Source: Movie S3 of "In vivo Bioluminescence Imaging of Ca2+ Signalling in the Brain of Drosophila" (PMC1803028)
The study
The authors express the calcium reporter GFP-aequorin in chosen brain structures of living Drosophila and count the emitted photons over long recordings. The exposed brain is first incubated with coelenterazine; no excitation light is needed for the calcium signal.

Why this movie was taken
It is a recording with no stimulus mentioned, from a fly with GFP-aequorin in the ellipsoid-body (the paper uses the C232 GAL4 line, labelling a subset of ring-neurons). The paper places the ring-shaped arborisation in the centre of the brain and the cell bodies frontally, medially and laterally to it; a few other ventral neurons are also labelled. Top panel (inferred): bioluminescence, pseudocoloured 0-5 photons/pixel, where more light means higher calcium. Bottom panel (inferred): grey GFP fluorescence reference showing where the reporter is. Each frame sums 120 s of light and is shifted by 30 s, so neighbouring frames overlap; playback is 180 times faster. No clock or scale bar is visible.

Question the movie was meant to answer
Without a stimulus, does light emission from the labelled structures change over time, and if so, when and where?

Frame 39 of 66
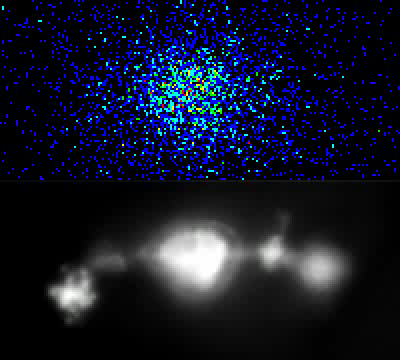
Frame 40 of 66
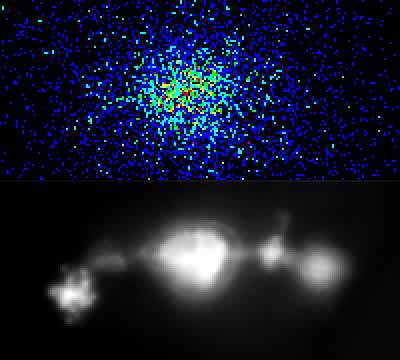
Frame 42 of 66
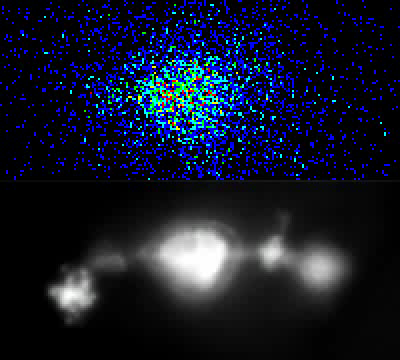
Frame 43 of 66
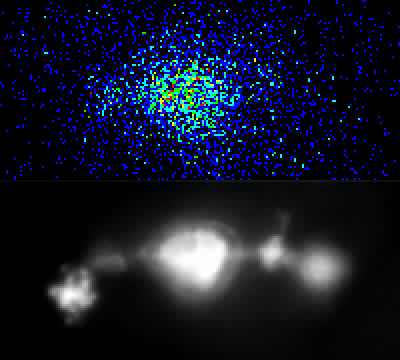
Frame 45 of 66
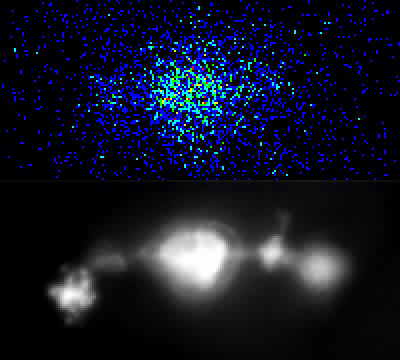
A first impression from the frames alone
Probable input neuropil peaks about two minutes after the ring. A distinct group appears here at frame 40 and grows to about 97 photons in the frame 43 sum, where ring scatter predicts about 27, while ring emission is falling. A sparser gap separates it from the ring. If this is the bulb, dendrites brighten after the mainly axonal arbor, the reverse of simple input-to-output flow. Inference: the event may start in recurrent ring connections and recruit bulb input or dendritic stores later.

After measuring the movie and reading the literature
Spot beside fly brain ring glows late
In one unprompted calcium event in one fly, a small spot beside the brain's central ring, probably where ring neurons receive input, glowed most strongly about two minutes after the ring, faded for about a minute and brightened again.

Ring neurons send mainly axonal branches into the ellipsoid-body ring; their presumed dendrites lie beside it, in the bulb. The driver used here probably mixes several ring-neuron types and labels much of the bulb. The first reader saw a probable bulb brighten after the ring. What cannot be tested comes first: this is one event in one fly, no bulb marker exists, and the order of onset is hidden by scatter.

The movie frames overlap, so I recovered separate 30 s bins. The flank box has no clipped pixels and no negative counts. The ring ignites in bin 38, which is also its maximum, then decays. The brightest movie frame, 41, is only the window holding the first four bins.

The left flank differs. Its light sits within about 3 pixels of the position predicted from the GFP neuropil, with a matching gap towards the ring. It holds 28-35 photons per bin through bins 40-43 while the ring falls from 534 to 409. After scatter correction it peaks in bins 41-43 in 92-95% of resamples, 1.5-2.5 min after the ring. Without correction, 30% of resamples peak with the ring. Scattered light off the axis cannot produce this time course (p < 2e-5), and of 18 boxes around the ring the two strongest departures are the two flanks.

The first reader missed two things. In bins 45-46 the left flank falls to scatter level, 14 photons where about 50 are expected, then recovers. The right flank does not dip; its raw maximum coincides with the ring, yet its scatter-corrected excess also comes late, mostly in bins 44-46. So the late excess is in 2 of 2 flanks and the dip in 1 of 2. The dip was picked after seeing the data.

The interpretation is only partly supported. A late peak is not a late start, and summed light from many cells does not show that dendrites followed axons of the same cells. Leftward spread, different cell subsets, slow clearance, local stores and late input all remain; none was tested.

In the KCl movie of the same driver, the lateral neurites outlast the ring by only 10-20 s, with no distinct left spot and contaminating cell bodies. The paper plots cell bodies about 25 s behind the ring under KCl, mentions spontaneous ring activity in one sentence and plots none of it. That makes this a new case of a known kind: parts of one labelled cell group peaking at different times, here over minutes and without a stimulus. I found no report of bulb-versus-ring timing like this, in a search limited to open papers.

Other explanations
Likelihoods below overlap and are not a partition.
1. Scatter from the ring alone: 5%. For: it explains most or all flank light in bins 38-39. Against: p < 2e-5 versus the off-axis halo, and the left flank empties while the ring still emits 540 photons.
2. Tissue movement: 8%. For: ring centroid moves about 3 px; the GFP panel is a still, so drift cannot be checked directly. Against: the left cluster keeps its rows in both humps.
3. Spread leftward through ring, tract and bulb: 30%. For: the left ring edge peaks at bin 39 while the core peaks at bin 38. Against: the right flank is late too, and right ring edge is not.
4. Different cell subsets active at different times: 35%. The driver is a probable composite. Not tested.
5. Same onset, slower clearance or local stores: 25%. For: slower lateral decay in S2. Against: slow decay alone gives no dip and rebound on the left.
6. Late recruitment of bulb input: 20%. Not tested; no trace of the inputs exists.
7. Other stained or out-of-focus cells: 10%.
8. Artefact of window overlap or clipping: excluded.

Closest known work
Nearest opened: PMC1803028 (source). Same: ring first, lateral compartment later, same driver. Differs: KCl, cell bodies rather than bulb, about 25 s rather than minutes, no rebound. It also reports a nicotine-induced second rise in mushroom-body lobes (mean 8 min), where the late part is axonal. Left as new: a minutes-long lag and a left dip and rebound beside the ring without a stimulus, in one event.
PMC4596083 (opened passages): aequorin imaging of mushroom bodies; forskolin- or IBMX-triggered events were synchronous across parts. Cites Minocci 2013 on spontaneous aequorin activity, which I did not read.
PMC6278638 (opened passages): c232 anatomy and polarity, no timing.
PMC9270026 (opened passages): bulb inputs to ring neurons and correlated calcium oscillations, citing Liang 2019 and Raccuglia 2019; no bulb-versus-ring lag in the passages read.
PMC7541083 (not opened) and PMC6664352 (not opened): abstracts state compartmental activity in Kenyon cells and differing soma, axon and dendrite signals; general precedents.

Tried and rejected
Rejected: scatter at a fixed share of the ring or of the halo; window overlap; repeated frames (none); clipping or negative counts in the flank (none); exhausted ring reporter.
Went against my reading: ring time course also fails in boxes that are mostly scatter (for example 300 degrees, p = 0.002), so I replaced it by the halo as reference. Against the halo, boxes at 0, 20 and 160 degrees also depart; all three lie near or overlap a flank. The right flank's raw peak is bin 38. The raw left peak is bin 38 in 30%. The S2 left flank has no distinct spot and is contaminated by cell bodies.
Narrowed from my first version: the word rhythm is dropped, and the dip is limited to 1 of 2 flanks.
Could not run: onset order, drift, cell identity, replication. A search for spreading depolarisation returned nothing on this event.

